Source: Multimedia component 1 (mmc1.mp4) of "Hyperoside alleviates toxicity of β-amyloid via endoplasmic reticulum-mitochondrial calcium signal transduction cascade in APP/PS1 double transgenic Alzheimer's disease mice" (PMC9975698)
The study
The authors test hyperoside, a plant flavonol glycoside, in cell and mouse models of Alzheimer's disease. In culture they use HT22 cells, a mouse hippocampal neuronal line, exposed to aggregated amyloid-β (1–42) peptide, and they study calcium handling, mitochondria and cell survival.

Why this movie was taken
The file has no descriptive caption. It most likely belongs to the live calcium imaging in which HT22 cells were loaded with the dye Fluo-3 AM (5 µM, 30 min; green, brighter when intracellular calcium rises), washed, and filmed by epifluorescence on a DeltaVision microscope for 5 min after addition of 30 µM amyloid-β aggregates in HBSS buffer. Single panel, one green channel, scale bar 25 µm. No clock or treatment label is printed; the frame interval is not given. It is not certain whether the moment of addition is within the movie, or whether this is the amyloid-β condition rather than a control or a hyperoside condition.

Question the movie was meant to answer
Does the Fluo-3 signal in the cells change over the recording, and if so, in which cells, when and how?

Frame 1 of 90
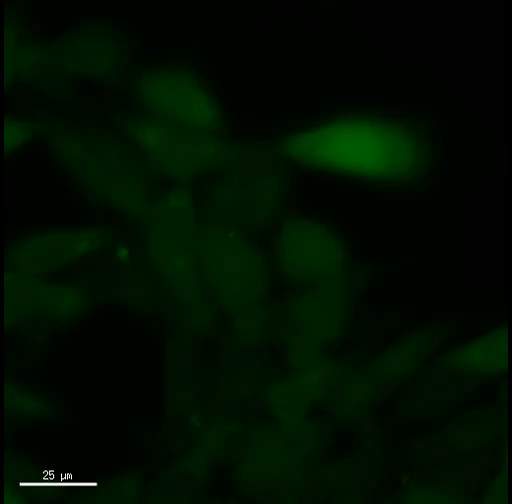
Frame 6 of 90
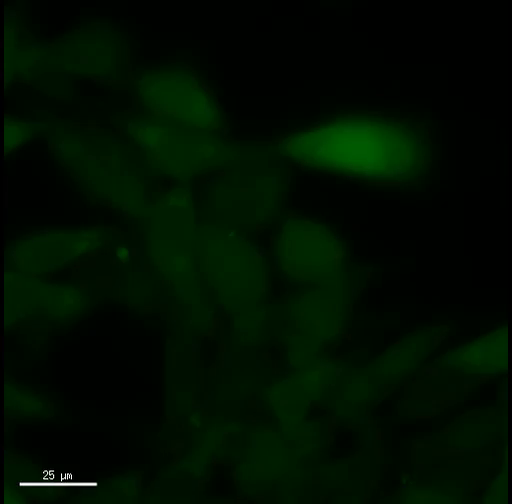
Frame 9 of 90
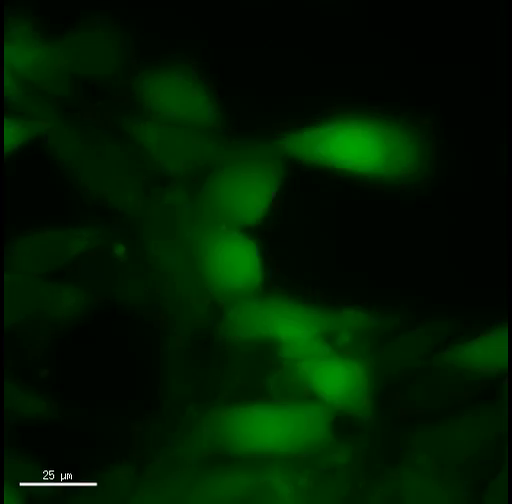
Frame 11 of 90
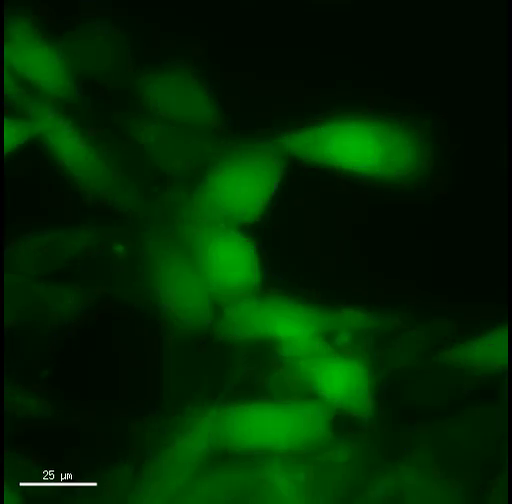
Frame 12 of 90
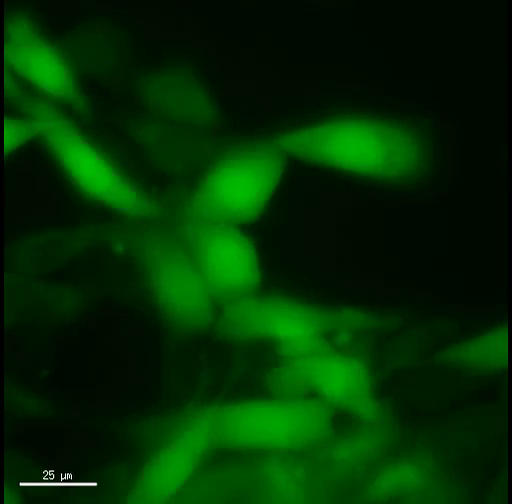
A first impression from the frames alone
A sudden local displacement of the cluster edge coincides with the first calcium rise. The frames up to 6 are still and dim. At frame 9 the two cells bordering the gap have left their places, the bare space is wider, and the cells along the new edge and in the lower group are several-fold brighter. The tapered and left-hand cells hardly move, so this is not a stage jump. Cells near the displaced edge are among the first to respond, while the left-hand cells, away from it, stay flat. Stretch or shear is known to open mechanosensitive channels. Inference: part of what would be scored as an amyloid-β response could be mechanical, or calcium-driven contraction could have pulled the edge back. The far-upper and left-border cells also respond without obvious displacement, so mechanics alone may not explain everything.

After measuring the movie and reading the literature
Cell edge shifts as calcium first rises
In one movie, two cells leave the edge of a cell cluster between two neighbouring frames in which calcium also first rises, but nothing is recorded in between, so it cannot be told which came first or whether one caused the other.

What cannot be tested comes first: there is one movie, one event, no vehicle film, no clock and no inhibitor. Cause and order are open.

The displacement is real. Both outer cells that border the empty space up to frame 8 are gone from it at frame 9, and the border steps back about 27 µm. Of 14 regions followed, 6 shift by 4 px or more, 4 of them with a trustworthy match; 8 do not, and several of these register almost perfectly, so the stage did not jump. Cells along the new border are 3.5-5 times brighter in that same frame. The first reader is right on this, except that the inner pair stayed and the outer pair left.

Does movement go with calcium? A little, perhaps. All three regions that rise at least twofold at frame 9 had shifted (3 of 6, against 0 of 8 still ones, p=0.055). But with trustworthy matches it is 2 of 4 against 0 of 7 (p=0.11), and at a 1.5-fold limit 3 of 8 still regions respond too (p=0.14). Rank correlations are not significant. One shifted cell fires later, and the still left spindle rises eightfold from frame 11. Unmoved neighbours can respond to a deformed neuron, so these cases weaken a mechanical start without excluding it. The paper's plate assay shows the response without external calcium, which does not favour stretch channels as the only source; its negative control is not described in the legend.

Nor can the order be read. Frames 1-8 hardly change: 0.31 rms over seven frames, against 0.90-2.33 over equal spans later. They are probably one held image, though their single-frame changes are not as small as the later duplicates, so true quiet frames remain possible. A lasting field-wide background step at frames 9-11 fits added liquid or a display change. Either way, movement and calcium both begin inside one interval that was not sampled.

One feature was missed: the cluster goes on closing in until the end while calcium falls. That fits contraction or recoil better than one push, but neither was tested.

The paper reports the calcium rise; I found no mention of movement in text searches or in Figs 7, 9, 10 and the graphical abstract. Supplementary 2C could not be displayed. Others guard against mechanical effects or subtract buffer controls. My judgement: a true local displacement of a known kind, of unknown cause, useful mainly as a reason to film vehicle addition with time stamps.

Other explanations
(a) Mechanical disturbance opened stretch-sensitive channels: about 10-15% as main cause, more as a part. For: all 3 regions that rise >=2-fold at frame 9 had shifted (3 of 6 vs 0 of 8, p=0.055). Against: not significant, weaker with reliable matches (2 of 4 vs 0 of 7, p=0.11); 3 of 8 still regions rise >=1.5-fold in the same frame; cell175 shifts but fires later. Fig. 9D: the response persists in calcium-free HBSS in a plate assay, which does not favour external entry as the only source. Untested: vehicle addition, GsMTx4.
(b) Calcium- or Aβ-driven contraction: about 25-30% as contributor, compatible with the best reading. For: compaction continues to the end. Against: the biggest border step is done by the first responding frame; tapered and left spindle brighten without clear displacement. Untested: blebbistatin.
(c) Outer cells detached and signalled to neighbours: about 15%. Against: cell bodies appear just below the vacated place, so being pulled back is equally possible.
(d) Stage or focus jump: <3% as main cause; still regions register at r 0.95-0.99.

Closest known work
Nearest: PMC10673841 (passages read): deforming one cultured neuron raises calcium in it and in about a third of untouched neighbours, via mechanosensitive channels and gap junctions. Same: deformation with calcium, unmoved responders. Differs: defined stimulus, primary neurons, no Aβ.
PMC4995397 (passages read): Aβ oligomers from a nanopipette raise calcium; the tip was kept away to avoid mechanosensitive channels and medium alone gave no rise. Same concern; no displaced cluster in the passages.
PMC4735473 (passages read): Aβ injected on Fluo-4 SH-SY5Y cells, buffer control subtracted.
PMC12380351 (passages read): Piezo1 and calcium in HT22, no flow step or Aβ in the passages.
PMC4179426 (passages read): cannabinoid-induced actomyosin retraction of growth cones, detectable by 2 min.
Left as new: one unreported instance of local cluster displacement at the first calcium rise in an HT22 film probably of Aβ addition; no new mechanism shown.

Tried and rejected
Stage jump (rejected). Brightening as mere movement of a bright cell into a dim place (rejected: 131 counts where pre-frame neighbours are ~35). Earlier flat claim that frames 1-8 are one held image: softened after a check, which supports it by total change but not cleanly by single steps. Label 'artefact': dropped, since the displacement itself is real and the time break is inferred. Dense optical flow across 8->9: spurious 2-6 px vectors in still cells, used only for later direction. Automatic speck tracker jumped between features in the cluster and was not used. Displacement-response tests: threshold-dependent, underpowered, regions not independent.

